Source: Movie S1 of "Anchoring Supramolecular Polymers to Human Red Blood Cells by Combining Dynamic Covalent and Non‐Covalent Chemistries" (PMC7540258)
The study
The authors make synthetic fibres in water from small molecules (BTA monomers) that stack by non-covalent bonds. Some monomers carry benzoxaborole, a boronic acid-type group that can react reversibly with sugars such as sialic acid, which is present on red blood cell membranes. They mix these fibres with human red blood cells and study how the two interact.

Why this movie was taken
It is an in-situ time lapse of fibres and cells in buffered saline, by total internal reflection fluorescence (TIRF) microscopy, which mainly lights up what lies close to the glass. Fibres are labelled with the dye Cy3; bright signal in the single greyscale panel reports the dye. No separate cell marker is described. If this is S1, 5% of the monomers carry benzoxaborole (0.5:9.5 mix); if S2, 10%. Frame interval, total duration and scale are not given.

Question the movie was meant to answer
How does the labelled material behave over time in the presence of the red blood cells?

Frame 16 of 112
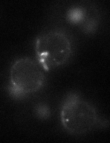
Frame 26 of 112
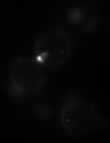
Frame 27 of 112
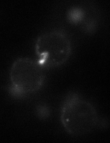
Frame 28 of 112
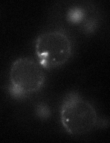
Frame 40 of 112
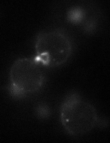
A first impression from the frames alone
One flexible bundle keeps a nearly fixed bar and bend while the rest cycles through open and folded shapes. The frames show the bar and bend keeping their place on the upper cell while the remainder forms arms, zigzags, loops, wedges and rings, and compact states reopen (48 to 51, 55 to 57, 72 to 77). It is established that many weak reversible bonds can hold a fibre while single bonds open. I infer that attachment is confined to a short stretch, either because ligands have gathered there or because the membrane, debris or glass holds it there. A 5-10% ligand fibre that bound evenly along its length would be expected to zip down onto the membrane, and this one does not. That makes local anchoring more informative than simple binding.

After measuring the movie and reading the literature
Fibre held at one short stretch, rest wriggling
One synthetic fibre at a red blood cell stays fixed along a short stretch while the rest wriggles, as the authors already reported, and their second movie, captioned as a different fibre mixture, is the same recording.

This rests on one fibre in one recording. The tests that would show what holds it (ligand-free fibres, enzyme-treated cells, bare glass, dye on the ligand) are not in these movies.

The movie shows a Cy3-labelled synthetic fibre at a red blood cell, near its contact with a neighbour. The first reader saw a fixed bar and bend with the rest cycling through shapes. The bar is real. After correcting the per-frame display stretch, it is found at the same place in 83 of 84 frames 16-99 and in 134 of 135 distinct frames to the end of the recording. Its intensity varies by 13%, against 71% in the lower-left part of the bundle and 7% in a static punctum.

Two parts fail. The bend passes the ridge threshold in only 4 of 84 frames, although fainter bends are visible in others. The recurrent second place is a spot about six pixels below the bar, in 124 of 135 frames. "Cycling" is too strong: the mobile part loses its shape within about three frames, as expected for random motion. The start at frame 16 is a focus jump. Later the bar splits into two dots in 23 of 29 frames, and focus explains this only partly.

The best account is that a short stretch is held and the rest fluctuates in the liquid. The source paper says so: one extremity attached, the other moving, bound and unbound portions alternating, ligand units perhaps clustered. Its ligand-free and sialic acid experiments support sugar binding for fibres in general. For this fibre, pinning against polylysine-coated glass stays open. The same group later saw partial attachment and clustered benzoxaborole on a sialic acid bilayer (PMC12452917). Failure to zip down is not by itself evidence of ligand gathering.

The repeat test gave an unexpected result. The other movie, captioned with twice the ligand, is the same recording. Its frames 1-72 equal main frames 41-112 at a constant offset, 72 of 72. Whole-image correlation is at least 0.9986. In the 59 pairs tested for noise outside the bundle, all 59 match their partner best, at a mean of 0.98 against about zero for mismatched frames. A file or caption mix-up is the simplest explanation (inference); which composition was filmed cannot be told. The two movies therefore give one example, not two.

Interest is low: the core is right but already reported and later followed up by the authors. What is left is the measurement and the overlap of the files.

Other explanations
1. Bar stuck to, or pinched against, polylysine-coated glass under the cell (about 30%). For: sharpens with puncta near the glass at frame 16; coated chamber; detached fibres adsorb to glass. Against: the bar lies inside the cell outline; later focus behaviour is mixed. No bare-glass movie.
2. A second, weaker holding point (about 25%, compatible with the main account). For: spot 6 px below the bar, ridge in 124 of 135 frames. Against: it falls to 17 of 22 late, CV 0.26, and a folded loop could cross there often.
3. Two fibres, one adsorbed and one mobile (about 10%). For: gap in frames 16-18; bar splitting into two dots. Against: a bend joins the parts in frames 21, 22, 41, 82.
4. Focus or display artefact behind the fixed/mobile contrast (under 5%): static puncta do not vary like the mobile part.
5. Ordered folding cycle (under 3%): no memory beyond about 2 frames.

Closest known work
Nearest: PMC7540258 (opened, the source). Same observation and same ligand-clustering suggestion; it gives no measurement.
PMC12452917 (opened, the benzoxaborole section read in full; PNAS 2025, same group): benzoxaborole fibres on a GD3 (sialic acid) bilayer show "partial attachment and partial displacement", stated to be similar to the red cell case, and dye-labelled benzoxaborole monomers cluster at a few sites on the bilayer but are relatively uniform on glass. Differs: flat model membrane. This is close to the two-dye test the first reader asked for.
PMC12076489 (opened by passages): BTA-Ba fibres anchored on bilayers to recruit antibodies; no pivoting fibre in the passages read.
PMC8875184 (search abstract only): theory of grafted semiflexible chains.
Left as new: only the numbers for one fibre and the overlap of the two movie files.

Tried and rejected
Registration of the two files by shift alone gave no noise match (0.07), because they differ in scale; rescaling by 1.091 gave 0.98.
S2 as an independent repeat: rejected for that reason.
Fixed bend: not supported, with a threshold caveat.
Cycling: rejected. Best non-adjacent tail match 0.97 against 0.90 for adjacent frames goes the other way at face value, but a best of many is inflated, and it shows at most that shapes recur, not that they cycle.
My first reading that the two-dot bar after frame 99 is only focus: withdrawn as unproven.
Other bundles as repeats: too blurred.
Literature searches found nothing closer.

